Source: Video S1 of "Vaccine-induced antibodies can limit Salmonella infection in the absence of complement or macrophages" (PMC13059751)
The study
The authors immunize mice with outer membrane vesicles (OMV) from Salmonella Typhimurium (STm), challenge them with live bacteria, and examine how antibodies, complement and phagocytic cells take part in the response to infection.

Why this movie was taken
It is the non-immunized spleen recording, to be compared with an OMV-immunized spleen; matching liver movies were also made. The supplementary legend says "non-infected", but the file caption says "non-immunized" and bacteria were injected, so non-immunized is almost certainly meant. The exposed spleen of an anaesthetised male C57BL/6 mouse was filmed by intravital microscopy (inverted Leica SP8). Antibodies given i.v. 30 min before imaging label F4/80 (blue, macrophages) and Ly6G (red, neutrophils). About 10^7 CFU of GFP-expressing STm (green) were injected i.v. at time zero. Single panel, 124 frames; the printed clock runs from 0 to 11 min 3.9 s, so about 5.4 s per frame if evenly spaced. Scale bar 74.3 µm.

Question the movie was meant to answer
In the first minutes after i.v. injection, when and where are bacteria seen in the spleen of a non-immunized mouse, how do they move, and how are they positioned relative to the F4/80 and Ly6G labelled cells?

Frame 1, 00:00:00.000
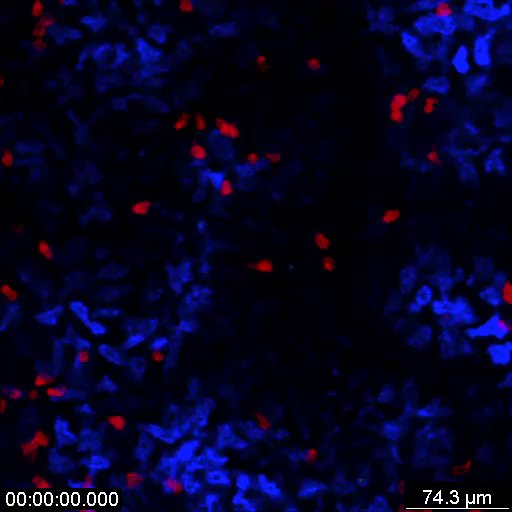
The spleen's red pulp filters blood. In mice, much of the blood leaves open-ended arterioles, percolates through a macrophage-lined meshwork and re-enters venous sinuses, so particles pass close to phagocytes. F4/80 marks the red pulp macrophages, which normally clear aged red cells and microbes, and Ly6G marks neutrophils, which circulate or pause there. The experiment asks what this filter does with a sudden intravenous load of *Salmonella* in a mouse without OMV-induced antibody. Capture here should depend on innate means such as complement, natural antibody, direct receptors and slow flow.

At time zero the filter is populated and essentially free of visible bacteria: I see no convincing GFP signal, as expected before the inoculum arrives. The macrophages form patchy networks of irregular, often touching cells, already labelled by antibody given through the blood, which fits their ready access to plasma. Scattered neutrophils, mostly single and compact, lie beside macrophages and in the F4/80-poor areas, with a few small groups but no large swarm. Those poor areas could be white pulp, large vessels or tissue the antibody reached badly; one frame cannot separate these. It also cannot tell which neutrophils are crawling, adherent or carried by blood.

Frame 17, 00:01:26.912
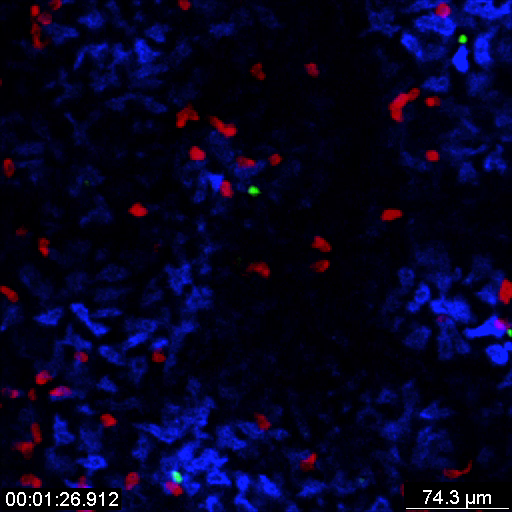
The first *Salmonella* have reached the spleen, and several stop almost as soon as they appear, so this filter can arrest some bacteria without vaccine-induced antibody. One arrives beside F4/80 macrophages by 28 s, another over a dense macrophage cluster next to a neutrophil from 33 s, and a third by 55 s in an F4/80-poor gap near a mixed group. All three stay within a few micrometres, far too still for particles carried by blood.

Others pass straight through: single bacteria at 0:49, 1:11 and 1:16 are each caught in only one view, so they flowed on or left the plane within about 5 s. The filter therefore stops some and lets others go from the start. Another now lies beside a macrophage and neutrophil.

Macrophage receptors, perhaps helped by complement, probably hold the two macrophage-associated bacteria, but overlap in one plane does not prove uptake. The third may be stuck to endothelium or an unlabelled cell.

Most neutrophils persist, changing shape or shifting slightly, so they are adherent or slowly crawling rather than carried by blood. None clearly converges on a bacterium yet.

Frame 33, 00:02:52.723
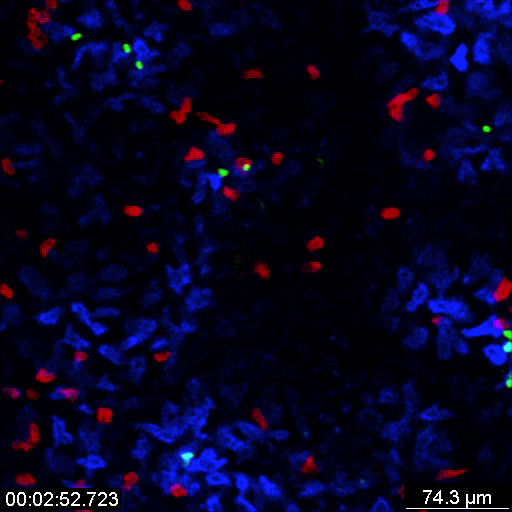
The spleen is now holding more *Salmonella* at once, roughly ten against four, mainly beside or over F4/80 macrophages. Three gather in one macrophage network and hold nearly still from 2:31, and others collect around strongly labelled macrophages on the opposite side of the tissue. A bacterium that lands on the dense macrophage cluster at 1:54 has kept its place since. The red pulp filter is therefore accumulating bacteria without vaccine-induced antibody, probably through slow flow and innate receptors or complement.

Arrest is often temporary, so I would soften my earlier reading that macrophages were holding the first arrivals. One shifts about 10 µm at 1:48 and is gone by 2:15. The one on the dense cluster fades abruptly at 1:32 to a faint spot and is lost by 2:52, which a move out of focus would explain as well as detachment. The one in the F4/80-poor gap leaves its site between 2:47 and 2:52, when another is seen about 25 µm away against a macrophage; that could be the same bacterium or a new arrival.

A neutrophil now has a bacterium too: it abuts the cell by 1:54, overlaps it by 2:21 and stays there. This suggests binding or early uptake, though a macrophage lies close by. The neutrophil barely moved, and there is no swarm, so chance contact is likelier than chemotaxis.

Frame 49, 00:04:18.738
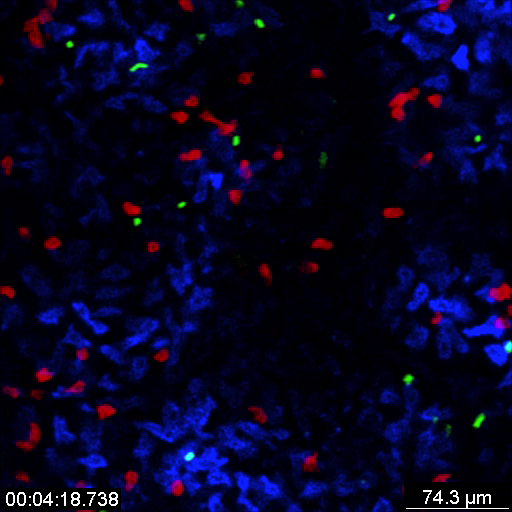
The spleen now holds more *Salmonella*, about 17 GFP spots against 10 or 11, but most contacts are still brief: only about five of those present at 2:52 are still held, so the filter slows bacteria more often than it fixes them. Two exceptions lie over strongly F4/80-positive macrophages and stay essentially fixed throughout. They are the best candidates for firm binding or uptake, perhaps through complement or scavenger receptors.

The macrophage network that held three still holds three, though not quite the same set: one leaves by 3:25, another takes its place at 3:41, and this newcomer closes on its neighbour until the two lie end to end from 4:03 as one long GFP shape. Elsewhere bacteria pause and move on. One rests at the edge of an F4/80-poor gap from 3:14 to 4:13, then disappears within one view, while a fainter spot persists about 15 µm deeper in the gap. Others shift by micrometres to tens of micrometres between views, probably percolating through the meshwork, though swimming cannot be excluded.

I would withdraw early uptake by the neutrophil: its bacterium slips off to its edge by 3:04 and is gone by 3:25. A second neutrophil is touched at 3:52 and overlapped from 4:03 to 4:13, but by 4:18 a bacterium lies just beyond it. Neutrophils still show no convergence.

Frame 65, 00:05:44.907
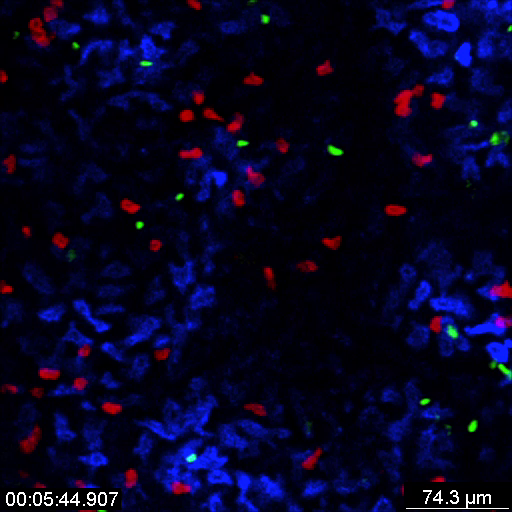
The spleen is now keeping more of its *Salmonella*: about twelve of the 17 bacteria present at 4:18 remain in place through 5:44 once slight tissue drift is allowed for. My earlier view that most contacts are brief therefore no longer fits. With roughly 20 GFP spots visible, arrest is outpacing loss, without vaccine-induced antibody.

One bacterium beside central F4/80 macrophages turns from upright to sideways between 4:18 and 5:07 while shifting only about 4 µm, as if tethered at the cell surface rather than fully enclosed. In a macrophage cluster at the field's margin, a broad, uneven GFP patch appears within one view at 4:24 and persists, perhaps several bacteria on one cell or some out of focus. Of my two best candidates for firm binding, only one remains; the other is lost at the field edge.

F4/80 macrophages are not the only holding sites. A faint spot in a poor gap gives way to a bright rod between 5:12 and 5:17, about 7 µm away, and the rod stays; so abrupt a change suggests a new arrival or one entering focus. Neutrophils remain local; one sits about 15 µm from a stationary bacterium without closing in.

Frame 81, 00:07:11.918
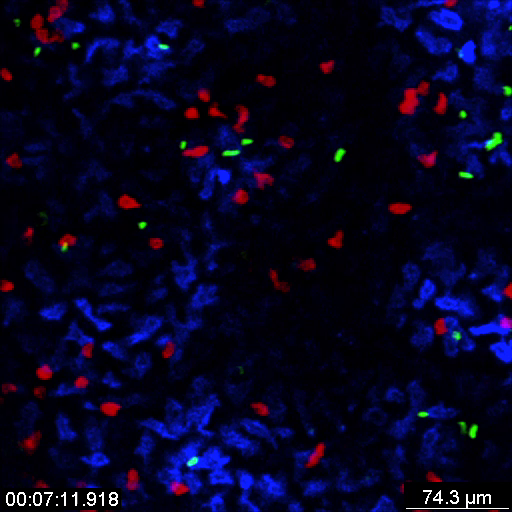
Capture and loss now roughly balance, with just over 20 *Salmonella* visible at both ends of this interval, so arrest no longer clearly outpaces loss. Several bacteria are held but not immobilised. In the F4/80-poor gap, one pivots through about 100° in stages while barely changing place, which suggests a tether to endothelium or an unlabelled cell. Another creeps roughly 15 µm across macrophages over about a minute. That is slow enough for repeated adhesion under weak flow, or for transport by a moving macrophage process.

The uneven GFP patch on marginal macrophages sharpens at 6:17 into a bright, elongated object about 17 µm long that stays put. That is too long for one ordinary *Salmonella*, so it is probably several bacteria together that came into focus or turned.

On a hollow F4/80 outline, one bacterium replaces another: the bright one is gone at 5:55, when a spot lies about 18 µm away, and a smaller one sits there from 6:01 onward. This exchange gives no sign of digestion, and uptake remains unproven.

A bacterium comes to overlap one neutrophil's edge by 6:12 and remains there, a longer contact than before. The neutrophil barely moves, and no swarm forms, so this still looks like chance capture.

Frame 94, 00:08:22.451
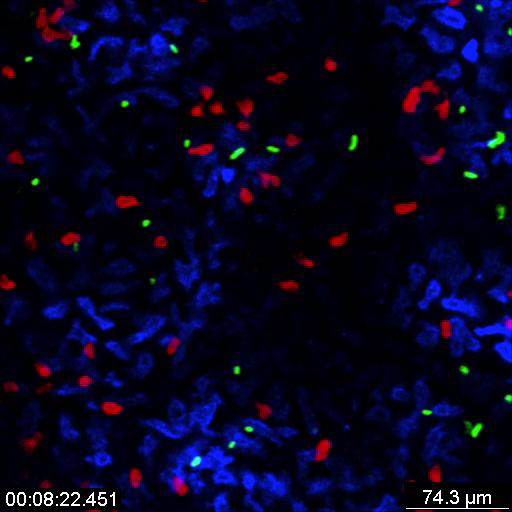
The spleen is gaining bacteria slowly again, about 25 *Salmonella* against 20–22, because around eleven remain held while newcomers arrive. The F4/80 cluster with my strongest firm-binding candidate keeps it and gains two neighbours from 7:44, which settle about 20 and 45 µm away.

Holding for minutes does not mean permanent capture. The bacterium beside the central macrophages, in place since before 4:18, is displaced by about 20 µm at 8:22, leaving behind a second one that lodged next to it by 7:11. The bacterium over the hollow macrophage outline is gone by 7:27. That is too abrupt for digestion; a bacterium about 22 µm away at 7:44 and on a neighbouring macrophage from 7:49 may be the same one, so detachment or a focus shift is likelier than killing.

In the F4/80-poor gap, the pivoting bacterium shifts about 10 µm between 7:44 and 8:00 and holds again, consistent with a tether slipping and re-forming. A second visitor stays there only from 7:44 to 8:00. Another arrests in a different poor area from 7:17, though a faintly labelled macrophage lies a few micrometres away.

The neutrophil's bacterium overlies the cell at 7:27, lies at its opposite edge until 8:00 and is then faint just off the first edge, which argues against stable uptake. Neutrophils change shape locally but still do not converge.

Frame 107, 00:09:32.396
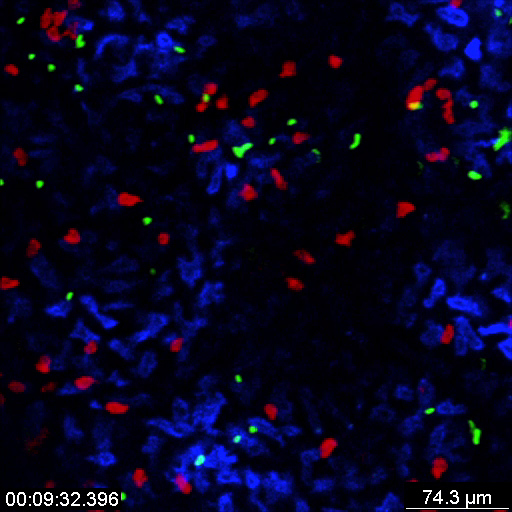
The spleen is gaining *Salmonella* faster again, roughly 32 GFP spots against 25, because about two-thirds of those present at 8:22 remain while newcomers stop at occupied sites. On the central F4/80 macrophages, a single held rod becomes a branched GFP shape by 8:48 and keeps that form, most likely because a second bacterium has lodged against it. The strongest firm-binding candidate shows such a union directly: a second bacterium lies end to end with it from 8:37 to 8:53, then is gone by 9:05, and the original is left in place. Local adhesion or slow flow could favour such sites. The pivoting bacterium in the F4/80-poor gap also still holds.

Neutrophils now share more of the contacts. One in the large group carries a bacterium at its edge from 9:00 onward, and another bacterium lodges among three neutrophils from 9:10. A third neutrophil is touched at 9:00 and narrows while the bacterium sits at its tip through 9:27, but the bacterium is gone by 9:32, so that contact failed. These cells stay roughly in place and do not swarm, so rising bacterial numbers explain the contacts better than chemotaxis. Overlap alone still does not prove uptake.

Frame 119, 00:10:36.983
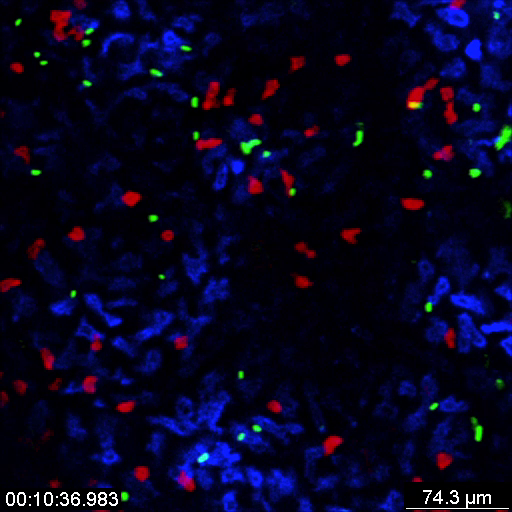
Capture and loss are roughly balanced again, with about 33 *Salmonella* visible at both ends and some 23 of them the same, but the bacteria divide into held and slowly travelling groups. Along the upper macrophage network, two move in the same general direction, roughly 15–25 µm in about half a minute, with pauses and changes of orientation. If identities hold between views, a shared direction favours weak flow with repeated adhesion over independent swimming.

Occupied sites remain sticky. A bacterium touches down beside the central branched GFP shape at 10:04, and from 10:15 one stays about 13 µm from it on the other side, either the same bacterium or a newcomer. The strongest firm-binding candidate and its two neighbours do not leave. Yet two bacteria just beyond the central site, steady until at least 10:20, are gone by 10:36.

Neutrophil contacts also differ. The bacterium among three neutrophils is lost by 9:38, so that lodging was brief, whereas the one in the large group has kept its bacterium since 9:00, making it the best neutrophil-binding candidate. Another neutrophil is newly touched at 10:36. None converge.

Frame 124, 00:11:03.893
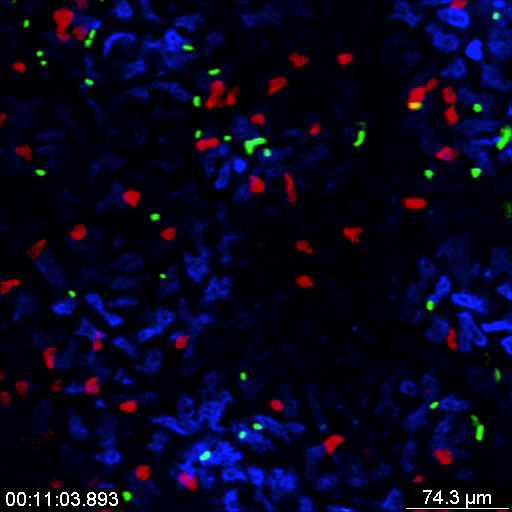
The spleen ends the recording with capture and loss still balanced, at about 35 *Salmonella*, most fixed in place. The strongest firm-binding candidate and its two neighbours, the branched GFP shape and the bacterium in the F4/80-poor gap all hold.

One travelling bacterium along the upper macrophages apparently jumps about 30 µm in 5 s, then slows to roughly 14 µm over the next 21 s as it nears a neutrophil group; the other has stopped. If identity holds, stop-and-go motion supports flow with intermittent adhesion.

The newly touched neutrophil loses its bacterium by 10:42 and elongates. Another bacterium overlaps a neutrophil tip at 10:42, but by 10:47 rests just beyond it, toward the central macrophages, and stays. Only the neutrophil in the large group keeps its bacterium, now for two minutes. Without OMV-induced antibody, this filter retains bacteria, but neutrophils do not swarm and neither uptake nor killing is demonstrated.

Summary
The spleen filters blood slowly past F4/80 macrophages in the red pulp, and here it accumulated *Salmonella* without OMV-induced antibody. No convincing bacteria were visible at 0:00. The first were seen by 28 s, and visible GFP spots rose to about 10 by 2:52, 20 by 5:44, 32 by 9:32 and 35 at 11:03. Some stopped at once while others were seen in a single view and gone within 5 s. Early arrest was often temporary: about half of those present at 2:52 were still held at 4:18, against roughly two-thirds of those present at 4:18, 8:22 or 9:32 over the intervals that followed. One landed on a strongly labelled macrophage cluster at 1:54, remained to the end and gained two neighbours from 7:44. Others pivoted in place or moved in stops and starts, which suggests tethering and intermittent adhesion in slow flow. Complement, natural antibody or innate receptors probably hold them, but none was labelled; for pneumococci, mouse red pulp macrophages need natural antibody and C3 (PMC11900858).

Neutrophils changed shape and shifted locally without swarming, and their number stayed near 40. Most of their contacts failed; one neutrophil in the large group kept its bacterium from 9:00 onward. Neither uptake nor killing was demonstrated.

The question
The movie answers this partly. Timing is clear: bacteria are absent at 0:00, present by 28 s and increasing until about 9:30, more slowly afterwards (2:52, 7:11, 9:32, 11:03). About half lie within 4 µm of an F4/80 macrophage, only modestly more than the third of the area such zones cover, and some arrest in F4/80-poor gaps. About one in twenty lies that close to a neutrophil, no more than chance, and usually briefly; the persistent contact shows at 9:32 and 11:03. Bacteria stay fixed, pivot, or travel in steps with pauses, with one apparent 30 µm jump in 5 s. Single-plane overlap cannot separate binding from uptake, identities between views are uncertain, and gradual drift or focus change affects counts. This recording alone cannot show what immunization changes; the companion immunized spleen, also one animal, shows fewer GFP objects, but more of them large.

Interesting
1. Held GFP objects can be several bacteria. Two meet end to end at 4:03 in one macrophage network, a second joins the firm candidate at 8:37 and leaves by 9:05, and the central rod becomes branched by 8:48. The largest, about 17 µm long from 6:17, stays on marginal macrophages. The rod in the F4/80-poor gap is about 10–14 µm throughout, varying as it turns, so it does not clearly grow. Spots may therefore undercount bacteria. Fairly sure for the pairs seen meeting or parting; clumped inoculum could explain the rest. Test: two differently coloured strains, injected sequentially, at higher resolution.

2. Some F4/80-poor sites hold bacteria for minutes, while the large central poor area, about a tenth of the field, has only about 1% of sightings. The holders could be endothelium, since lining cells capture bacteria in human spleen (PMC13421466), or marginal zone macrophages, which have low or variable F4/80 in mice (PMC4585205); the empty area may be white pulp. Retention is fairly sure, identity a guess. Test: label CD169, MARCO, SIGN-R1, CD31 and B cells.

3. Visible bacteria rise fastest in the first five minutes, about 4–5 per minute, pause from 5:44 to 7:11, rise again, then gain only about one per minute after 9:00. Falling blood supply or filling of sites could slow the gain, and this movie cannot separate them. Moderately sure of the slowing. Test: serial blood counts, a dose series and volumetric imaging, with and without C3.

